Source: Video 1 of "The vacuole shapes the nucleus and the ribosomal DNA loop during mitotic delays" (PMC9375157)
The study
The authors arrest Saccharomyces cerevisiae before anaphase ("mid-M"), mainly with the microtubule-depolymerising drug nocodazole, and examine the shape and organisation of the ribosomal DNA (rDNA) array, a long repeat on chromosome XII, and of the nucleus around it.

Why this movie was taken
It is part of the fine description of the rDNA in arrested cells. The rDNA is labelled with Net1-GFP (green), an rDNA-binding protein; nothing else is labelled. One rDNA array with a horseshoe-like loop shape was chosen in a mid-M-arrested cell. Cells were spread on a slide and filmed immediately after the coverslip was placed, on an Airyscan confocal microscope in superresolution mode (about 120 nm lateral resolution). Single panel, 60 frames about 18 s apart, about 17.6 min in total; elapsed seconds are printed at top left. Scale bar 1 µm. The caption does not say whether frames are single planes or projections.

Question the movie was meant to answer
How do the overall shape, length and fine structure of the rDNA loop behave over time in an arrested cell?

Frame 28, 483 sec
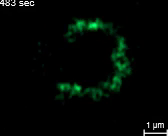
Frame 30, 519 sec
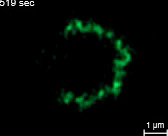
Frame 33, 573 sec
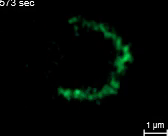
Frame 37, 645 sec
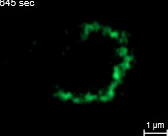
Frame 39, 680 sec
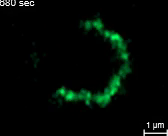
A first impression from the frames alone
The loop shortens by about a third after minutes of steady length, mostly on one side, without loss of Net1. Frames and notes: visible contour stays near 8 µm to 483 s, eases to about 7.3 µm by 600-645 s, falls to about 5.5 µm by 806 s, then levels near 5.3 µm. Total Net1 does not fall, so signal per micrometre rises by about half. The side from the brighter end to the pale stretch shrinks from about 5.3 to 3.0 µm with similar Net1, while the rest keeps about 2.4 µm. By 985-1056 s the brighter-ended arm also looks thicker. Established: condensin compacts mitotic rDNA lengthwise, and heat or stress hypercondenses it. Inference: part of the array switches to a denser state during arrest, perhaps triggered by light or coverslip stress. The delayed onset and plateau look more like a switch than random fluctuation. Tilt through the optical section is the main rival.

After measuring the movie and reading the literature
Arrested yeast rDNA loop shortens after several minutes
In one filmed arrested yeast cell the visible ribosomal-DNA loop shortens by over a third after several minutes, which the authors already report and which also happens in seven of seven loops measured in a companion movie, although tilting of the loop could explain part or all of it in the first cell.

Three tests that the claim needs are missing or went against it. There is no 3D stack of this loop and no unlit control. A test for tilt did not clear this movie: the outline keeps its long axis (4.6 then 5.0 µm) while the short axis halves, 3.5 to 1.6 µm. A loop rolling about its long axis would look the same.

What is seen, in one loop: the visible contour goes from about 7.4 µm in frames 11-25 to 6.5 in 36-40 and 4.6 at the end, with the fastest loss at about 700-840 s and the same end length at three settings. The first ten frames cannot support a steady 8 µm, because the upper arm is barely visible. Net1 is not constant either; the sum rises by about half from the first ten frames, so focus or display changed. The one-sided shortening can be reproduced by following the pale site, but that site almost vanishes during the fast phase and reappears elsewhere.

The companion movies favour real contraction, as a group. In Video 3, seven of seven loops I measured, out of fifteen numbered nuclei, shorten by 36-57%, and in all seven both outline axes shrink, unlike the loop of Video 1. At the strictest threshold three of the seven are undecided because dim early loops break up. Two of seven shorten before six minutes, so a common ten-minute delay is not supported. Late saturation limits the Net1 sums there. In Video 4, which stops before ten minutes, neither of two measured loops clearly shortens.

The authors already report this. The Video 1 caption says the length is static for about 600 s and then contracts. The Video 3 caption says contraction is nearly synchronous and across the loop, not from one edge, against the one-sided reading. They call the loop photosensitive and attribute contraction in movies 3 and 4 to live imaging. Stress-induced shortening of arrested rDNA loops is established, and one study found no change in condensin binding.

My judgement: contraction is about 60% likely to be the larger part of the change in this cell, and tilt about 35%. The trigger and mechanism are untested here. What would be new, uneven contraction along one array, rests on one loop with an insecure landmark.

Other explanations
1. Tilt or an arm leaving the optical section as main cause in V1: about 35%. For: only the minor axis shrinks, Net1 total changes, upper arm goes from faint to bright, and the paper documents changes of view (V3 nucleus 3). Against: authors call it contraction; V3 loops shrink in both axes. A z-stack is needed and does not exist for V1.
2. Bleaching or threshold clipping of a faint end: about 3%. Against: signal rises and three settings agree on the end length. In V3 the 0.5 threshold does fail for dim early loops.
3. One part of the array switching to a denser state: about 8%. For: tracked valley. Against: landmark lost in the fast phase; authors describe V3 contraction as across the loop, not recoil from one edge; easing precedes the fast step.
4. Change of the vacuole under the loop: no marker in V1, untested, about 15%; compatible with contraction.
Numbers 2-4 may overlap with the main explanation.

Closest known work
Nearest: PMC9375157 (source, opened), same movie and same contraction stated. Left over: length curve, outline-axis test, possible unevenness.
PMC7054013 Shen & Skibbens 2020 (opened, passages): heat-induced dramatic loop shortening in arrested cells, fast and reversible, also by TORC1-inhibiting stress, with no change in condensin binding; fixed populations, not filmed single loops.
PMC6721496 review 2019 (opened, passages): stresses including UV compact rDNA.
PMC5884360 Matos-Perdomo & Machín 2018: not openable, known only by citation.
PMC7718758: abstract only, cumulative light dose affects yeast growth.

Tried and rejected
Constant Net1 as proof of densification in V1: rejected. Bleaching or threshold as sole cause in V1: rejected. Outline-axis test to exclude tilt: came out against excluding it in V1, in favour of contraction in V3. A fixed 2.4 µm window from the lower end: Net1 inside rises 34k to 64k, ambiguous. Valley tracking: suggestive, landmark not continuous. Abrupt switch: easing starts near 420 s before the fast step at about 700-840 s, and V3 lengths mostly fall over minutes.

